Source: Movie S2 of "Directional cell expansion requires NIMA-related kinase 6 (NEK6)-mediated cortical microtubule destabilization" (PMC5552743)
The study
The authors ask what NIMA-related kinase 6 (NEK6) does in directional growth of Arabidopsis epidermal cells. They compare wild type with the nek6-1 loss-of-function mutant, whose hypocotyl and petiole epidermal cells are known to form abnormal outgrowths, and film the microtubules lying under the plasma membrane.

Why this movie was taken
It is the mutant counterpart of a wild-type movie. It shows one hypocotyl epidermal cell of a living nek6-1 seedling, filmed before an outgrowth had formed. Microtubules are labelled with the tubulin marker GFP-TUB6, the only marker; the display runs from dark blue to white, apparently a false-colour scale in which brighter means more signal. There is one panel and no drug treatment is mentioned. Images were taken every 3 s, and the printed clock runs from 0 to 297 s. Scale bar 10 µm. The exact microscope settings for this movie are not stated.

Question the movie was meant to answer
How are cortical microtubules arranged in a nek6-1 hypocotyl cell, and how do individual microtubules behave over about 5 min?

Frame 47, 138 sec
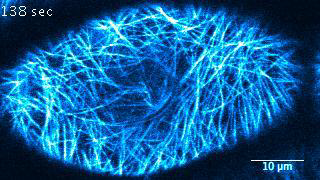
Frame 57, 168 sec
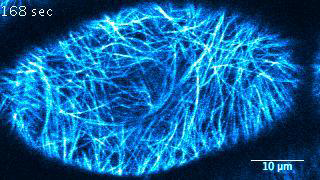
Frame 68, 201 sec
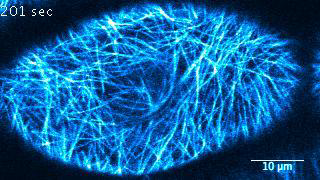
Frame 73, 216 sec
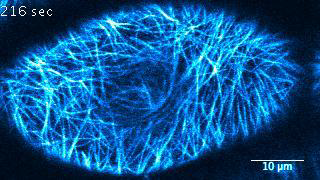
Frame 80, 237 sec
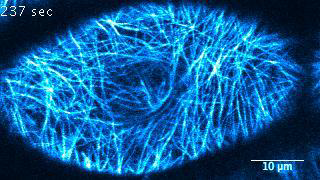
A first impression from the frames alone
The curved bundle is rebuilt into a longer C-shaped arc around the middle, with smaller arcs inside it late on. In the frames, the curved bundle first runs mainly into the oblique strands of the far half. From about 144 to 159 s steep strands rise from it toward the upper flank. By about 260 to 297 s bundle and steep strands form one thick, smooth C, with fainter curved strands inside it around 195 s and 261 to 273 s. The earlier notes call this bundle persistent, but its path and extent change progressively. Microtubules are known to respond to surface curvature and wall stress, and curved or whorled arrays occur in other cells with outgrowths. By inference, the arc may be a whorl assembling around a mechanical or geometric feature before an outgrowth. Part of its late brightness comes from the focus step at 249 s, but the new path was already visible before that step.

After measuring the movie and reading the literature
Microtubules assemble into an arc around cell centre
In one plant epidermal cell lacking the kinase NEK6, microtubules that first ran past the middle of the cell were joined over about five minutes by new strands until they curved around one side of a small central patch; the paper already shows such arcs as still images, but I did not find it describing one forming.

What cannot be tested comes first: there is one nek6-1 cell, no wall marker, no Z-stack and no later time point. Nothing here can show that the arc marks a future outgrowth.

Cortical microtubules guide cellulose deposition, so a circular array could matter for where a plant cell later bulges. The first reader reported a curved bundle rebuilt into a longer C around the middle of a nek6-1 hypocotyl cell.

That rebuilding is real in this cell. At the start only the lower flank ran around the centre. An index of tangential alignment over the right-hand arc climbed from 0.36 to 0.75, and over the upper flank from 0.08 to 0.63. The index did not jump at the three focus steps, and windows at similar focus differ twofold, so the C was not simply out of view. The significant rise at constant focus lies in frames 1-46; the next block is not significant and the last is flat to falling. The arc therefore began earlier than reported, with a curved strand over the top at frames 31-45; the gap in the outer path filled from about frame 55. The left side stays open, the top quarter lost contrast, and steady growth of the smallest arc was not supported.

How unusual is it? It is the only site in this cell to reach 0.7, and none does in the one wild-type cell (highest 0.56). But changes of this size, up and down, occur at 1-3% of tested positions in both cells. Fast remodelling is ordinary; the coherent endpoint stands out, in a place chosen after seeing it.

What shapes it? In two of three focus steps the middle responded most strongly, as a sunken patch or underlying cytoplasm would; the third disagreed. The patch lies near the cell centroid. ABA-induced protrusions form mid-cell, and a soft patch is predicted to be ringed by stress. This leaves the outgrowth reading possible; a mounting dimple fits as well.

The source paper already traces C-shaped and closed circular paths in nek6-1 cells in Fig. 2a,b, and offers trapping at crossovers, longer detachment and more bundling. What is left is the time course of one arc. A 2020 paper linking NEK6 to tensile stress (cited) was not available and may narrow this further.

Verdict: a confirmed time course, in one cell, of a pattern known from stills, most simply explained by bundling of long-lived bent microtubules. Cause and outgrowth link are untested.

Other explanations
1. Stress- or geometry-guided whorl at a future outgrowth site (about 15%). Tests needed: same cell hours later, wall marker, counts in many cells; none can be run. For: outgrowth-prone mutant; arc near the cell centre, where the single ABA-induced protrusion forms; a softened patch is predicted to have circumferential stress. Against: n=1; left side open; a dimple is not a bulge; growth of the arc stops by frame 84; root hair sites show radial microtubules.
2. Fibres following a mounting dimple or an organelle or nucleus beneath the cortex (about 15%). Test needed: Z-stack with membrane or nuclear marker. For: central focus response in 2 of 3 steps, haze. Against: the third step; no sign of a coverslip or nucleus; does not by itself explain growth over time. Can combine with the best explanation.
3. Focus artefact, C present from 0 s (about 5%). Tests run: index across steps, within blocks, like-focus comparison; all against it, except that the within-block rise is significant only in 1-46. Extra brightness after frame 84 is partly focus.
4. Lateral sweeping of the old bundle (about 5%): kymograph strands mostly stay in place.

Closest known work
Nearest opened: PMC5552743 (source). Same: mutant, marker, tissue, curved and circular microtubule traces in stills. Left as new: the time course of one partial arc, assembled on an existing bundle near the cell centre.
PMC4464343 (opened, passages): ABA-induced outgrowths, one in the middle of each hypocotyl epidermal cell; microtubules disorganised; no arc forming in the passages read.
PMC5083785 (opened, passages): stress model; softened patch gives circumferential stress, stiffened gives radial; root hair sites show radial microtubules; not hypocotyl or nek6.
PMC13714603 (opened, passages): cites Takatani et al. 2020, Curr. Biol. ('Microtubule response to tensile stress is curbed by NEK6 to buffer growth variation in the Arabidopsis hypocotyl'); I could not find that paper in PMC and did not read it, so it may already report arcs around outgrowths.
PMC10334548, PMC5507347, PMC5443160 (not opened; search abstracts): microtubules and stress, conical cells, katanin; general relation only.

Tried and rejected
Whole-cell circularity scan by minimum of four sub-arcs: also high at the cell's right end and lower right, so not used as proof. Steady growth of the smallest inner arc: not supported. The size of the change as evidence: rejected, rises and falls this large occur elsewhere in both cells. Uniform filling of the C: rejected, the top quarter lost contrast. Rise in every focus block: not shown, flat to falling after 84. Focus-reveal explanation: rejected. Dimple from all three focus steps: only two agree. The 2020 NEK6 stress paper: not found in PMC.

